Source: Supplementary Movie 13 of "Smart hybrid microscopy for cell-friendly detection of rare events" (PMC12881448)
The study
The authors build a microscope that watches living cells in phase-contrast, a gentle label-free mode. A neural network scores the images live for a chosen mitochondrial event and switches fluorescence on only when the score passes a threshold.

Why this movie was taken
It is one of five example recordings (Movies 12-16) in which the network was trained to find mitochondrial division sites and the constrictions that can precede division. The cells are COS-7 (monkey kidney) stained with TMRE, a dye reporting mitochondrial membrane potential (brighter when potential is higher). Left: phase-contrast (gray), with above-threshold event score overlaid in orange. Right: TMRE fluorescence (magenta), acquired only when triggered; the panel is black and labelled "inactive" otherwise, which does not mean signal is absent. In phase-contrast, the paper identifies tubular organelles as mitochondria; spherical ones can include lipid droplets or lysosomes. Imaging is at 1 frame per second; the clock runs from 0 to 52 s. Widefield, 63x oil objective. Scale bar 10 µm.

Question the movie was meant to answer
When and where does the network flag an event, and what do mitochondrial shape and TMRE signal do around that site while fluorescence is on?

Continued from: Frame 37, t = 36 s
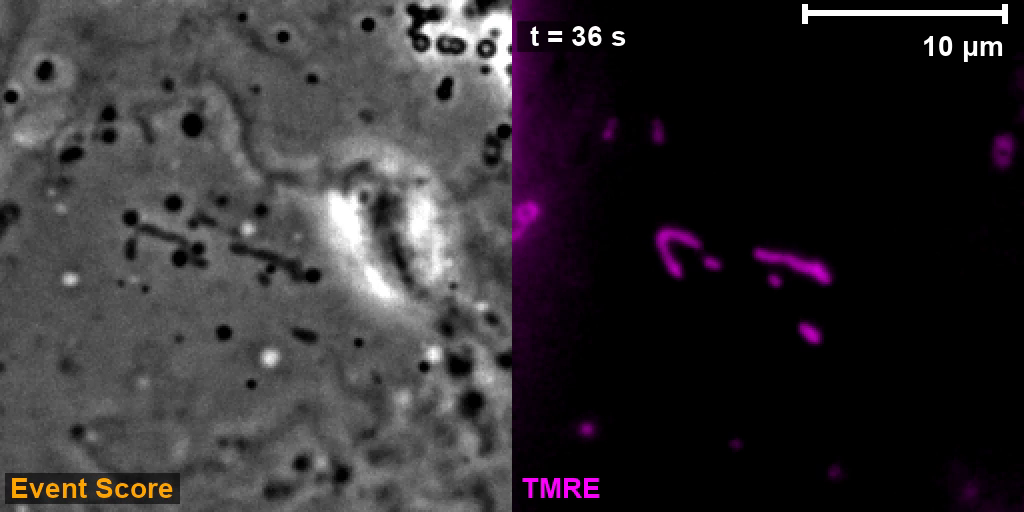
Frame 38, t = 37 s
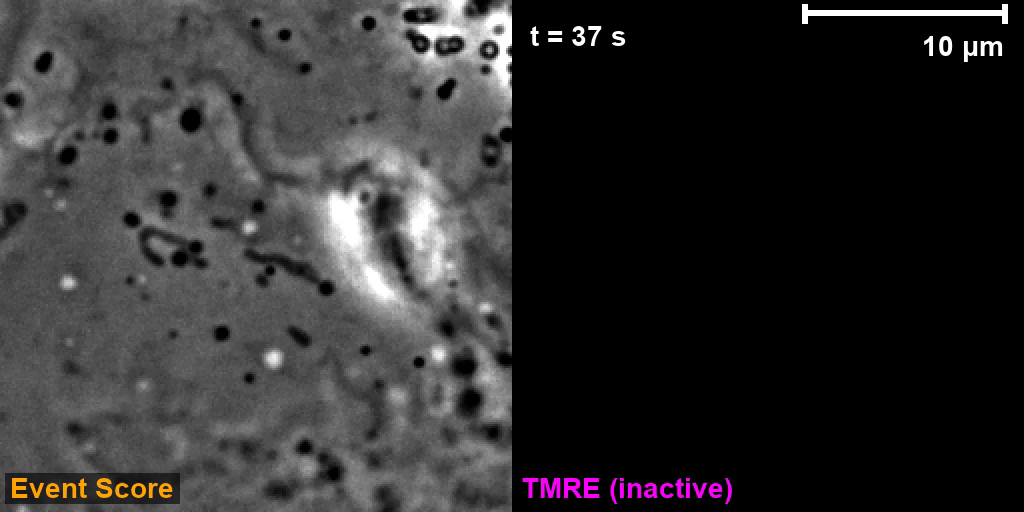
The hooked half of the main mitochondrion stays folded as one tubule, and phase-contrast now shows this directly: a continuous dark line runs around the bend where a gap appeared a second ago. This confirms that the fold is real and that the apparent constriction at the bend was not a division.

The darker half moves about 0.6 µm farther away, and the granule at its far tip travels the same way, which suggests shared transport or a contact between them. The small piece lies just past the granules at the end of the V's other arm, roughly 2 µm from the darker half. Such independent movement makes a surviving bridge at the flagged site unlikely.

With no new flag, TMRE recording has ended, so the missing signal is not depolarization. All parts were polarized at the last reading, at 36 s, including the darker half after its brief dimming at 27 s. The dye gap already existed when fluorescence began, so the moment of scission was not captured. Two originally separate mitochondria remain possible, but the neck's gradual fading over the preceding 19 s favours one tubule that was pinched apart.

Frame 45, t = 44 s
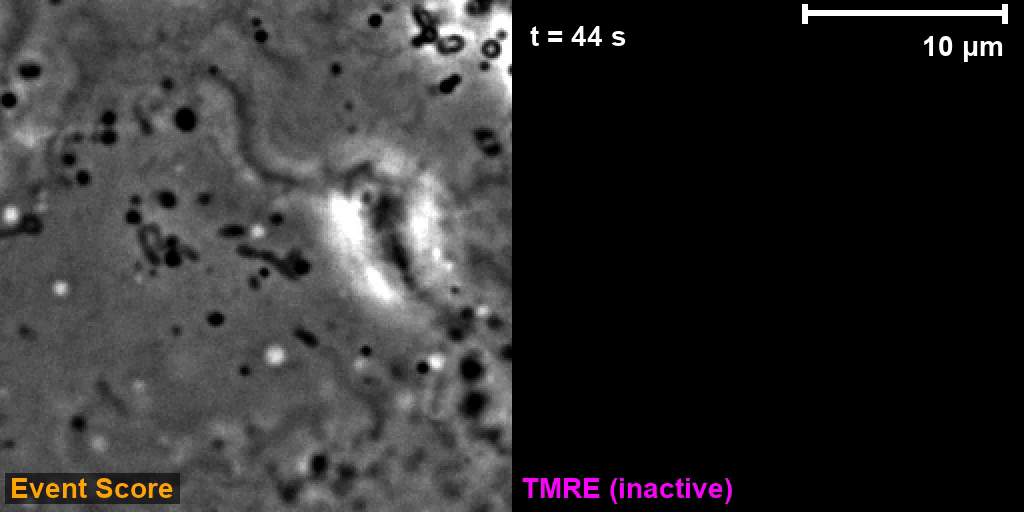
The darker half of the main mitochondrion appears to fold at its far tip, pulled back together with its attached granule. Tip and granule barely move until 40 s, then shift nearly 1 µm toward the near end by 42 s. The tubule looks about 1 µm shorter, but its tip thickens and seems to curl around the granule by 44 s, so the length was probably folded rather than lost. This reversal of their earlier shared motion strengthens the case for a contact between them, with motors or actin probably supplying the force, although overlap remains possible.

The hooked half closes into a narrower hairpin beside clustered granules without visibly breaking, and the small piece stays at the end of its other arm. About 1.7–1.9 µm separates this piece from the darker half, and the two sides neither rejoin nor tether visibly. A rod of uncertain identity approaches the darker half's near end by 42 s, but a gap remains.

The network flags nothing, consistent with reshaping without division; polarization is currently unmeasured.

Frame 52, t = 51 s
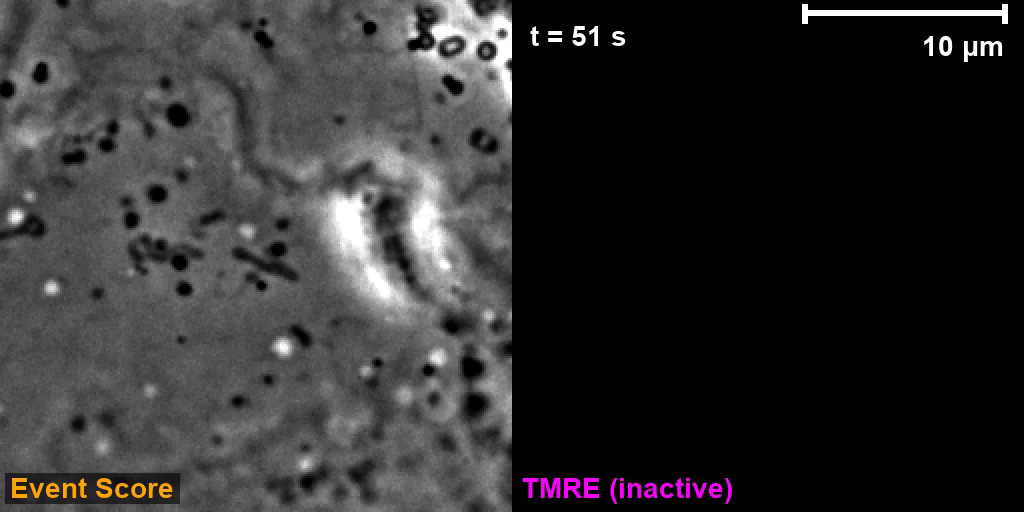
The darker half of the main mitochondrion straightens again. By 48 s its far end extends past the granule I thought it had curled around, while the granule shifts about 1 µm back along its side. The tubule lengthens by no more than about 0.5 µm, so part of the thickened tip at 44 s was probably granule overlap rather than a fold. Any contact with the granule was therefore loose or sliding.

The hooked half opens from its narrow hairpin after 46 s, and by 49 s a continuous line in phase-contrast runs from its loop past a granule to the former small piece. The piece is therefore probably still part of this mitochondrion, so the neck that set it off did not lead to a visible division, although overlap could mimic continuity. Another granule travels about 2 µm toward it, mostly after 46 s. The rod near the darker half pivots and then retreats, showing no fusion.

The two halves come to about 1.3 µm apart but do not rejoin, and no new flag appears. Persistent independent reshaping fits separate organelles; present polarization is unknown with TMRE off.

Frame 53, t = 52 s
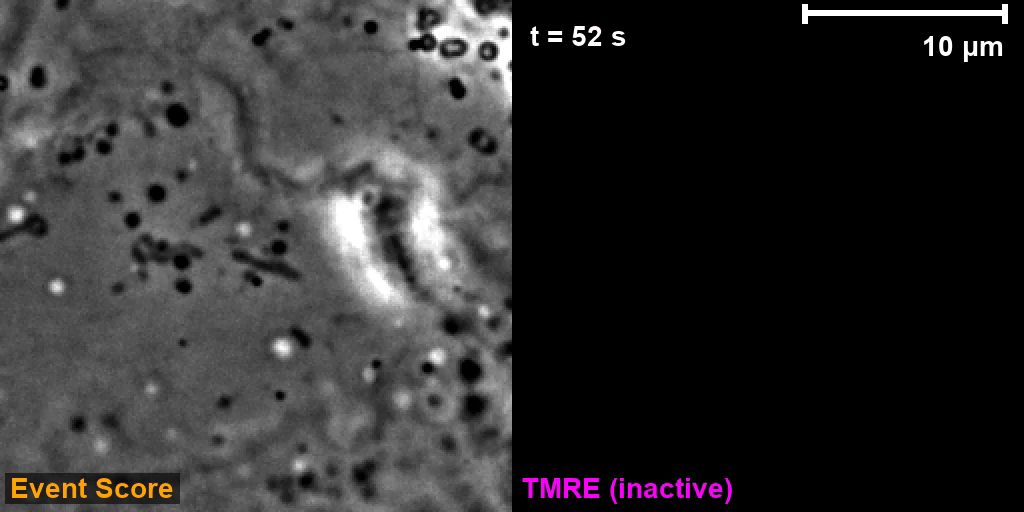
The hooked half of the main mitochondrion may be thinning near its free end. A break in contrast now sets off a small, faint spot there, where the tubule looked nearly continuous a second ago. A constriction could do this, but so could a tilted tip, or one of the small granules that have hovered by this end moving away. Earlier breaks in this half proved misleading, the network flags nothing, and one frame cannot show whether this one lasts. The darker half stays continuous and almost still, its gap from the hooked half unchanged.

Transport continues: a granule moves about 1 µm closer to the hooked half, a motor-like speed, while another shifts about 0.6 µm above it.

The recording therefore ends with two halves that have moved independently since the single flag at 16 s. Gradual neck fading, then independent motion, then dimming of the darker half alone at 27 s together favour a division at the flagged site, although two mitochondria first lying end to end remain possible. Neither half visibly lost TMRE as they first separated; the darker half's loss came later, lasted seconds and largely reversed before recording ended at 36 s.

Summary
Mitochondria in this COS-7 cell are moved, bent and probably divided while respiration keeps them mostly polarized. In other work, ER, actin and Drp1 narrow a tubule before scission, and many narrowings relax. Here the main mitochondrion, about 7 µm from end to end, is already slightly pale at its middle at 0 s. Its neck falls to about half of the flanking contrast by 6–7 s, holds there, tightens again from 15 s, is flagged at 16 s and fades into background by 19 s. When TMRE comes on at 18 s, both halves are polarized, with a gap of about half a micrometre between them. By 20 s they bend out of line. At 24 s the hooked half's tip touches the darker half, then pulls back as a bead on a faint neck. At 27 s the darker half alone loses about half of its TMRE and then recovers over roughly 4 s. The gap between bead and darker half reaches about 1.7 µm by 36 s, while the hooked half stretches (34 s) and folds into a continuous V (36 s). TMRE stops by 37 s. The halves keep reshaping until 52 s without visibly rejoining, probably driven by motors, actin and organelle contacts, none of which is labelled.

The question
Largely answered. The network flags one site, mid-tubule on the main mitochondrion, at 16 s, during progressive narrowing; the score falls below threshold by 17 s although the neck keeps fading. At 18 s TMRE there is down to about a quarter of the signal beside it. By 23 s the gap holds no dye. Both halves keep their signal as they separate. At 27 s the darker half briefly depolarizes and the hooked half does not, so the two were probably electrically separate by then. This favours a real division site. The exact moment of scission was not captured, and two mitochondria first lying end to end, though less likely, cannot be excluded. The decisive frames are 0–7, 16–20, 23, 27 and 36 s.

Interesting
1. The darker half's flicker at 27 s spares its neighbours. Similar transients occur in single mitochondria elsewhere (PMC3228761), and one model ties them to brief fusion pores between touching mitochondria (PMC3981180); here the hook's tip touched the darker half three seconds earlier. The dimming is clear but its cause is not. A matrix pH sensor with a potential-independent marker, and lower light, would test pore opening against light stress.

2. The hooked half's tip becomes a bead from 24 s at an unflagged neck, yet faint TMRE links it through 36 s and phase-contrast looks continuous at 49 s. It is probably a constriction that did not divide. Confidence is moderate, because blur and granules obscure the neck. Labelled Drp1 and matrix photoactivation would test it.

3. Beside the large granule, a faint strand separates into two rods by 19 s, an unflagged possible division, although they may only have been lying end to end. They have about half of the main mitochondrion's brightness, through lower potential, thinness or focus. Ratioing TMRE to a matrix marker, with FCCP as a depolarized control, would separate these.

4. Two TMRE-positive rings lie near opposite edges of the field (18 and 36 s), with matching rings in phase-contrast. They could be looped mitochondria, which other work links to stress (PMC12377718), or swollen ones with a dim core. Z-stacks with a potential-independent matrix marker would help.

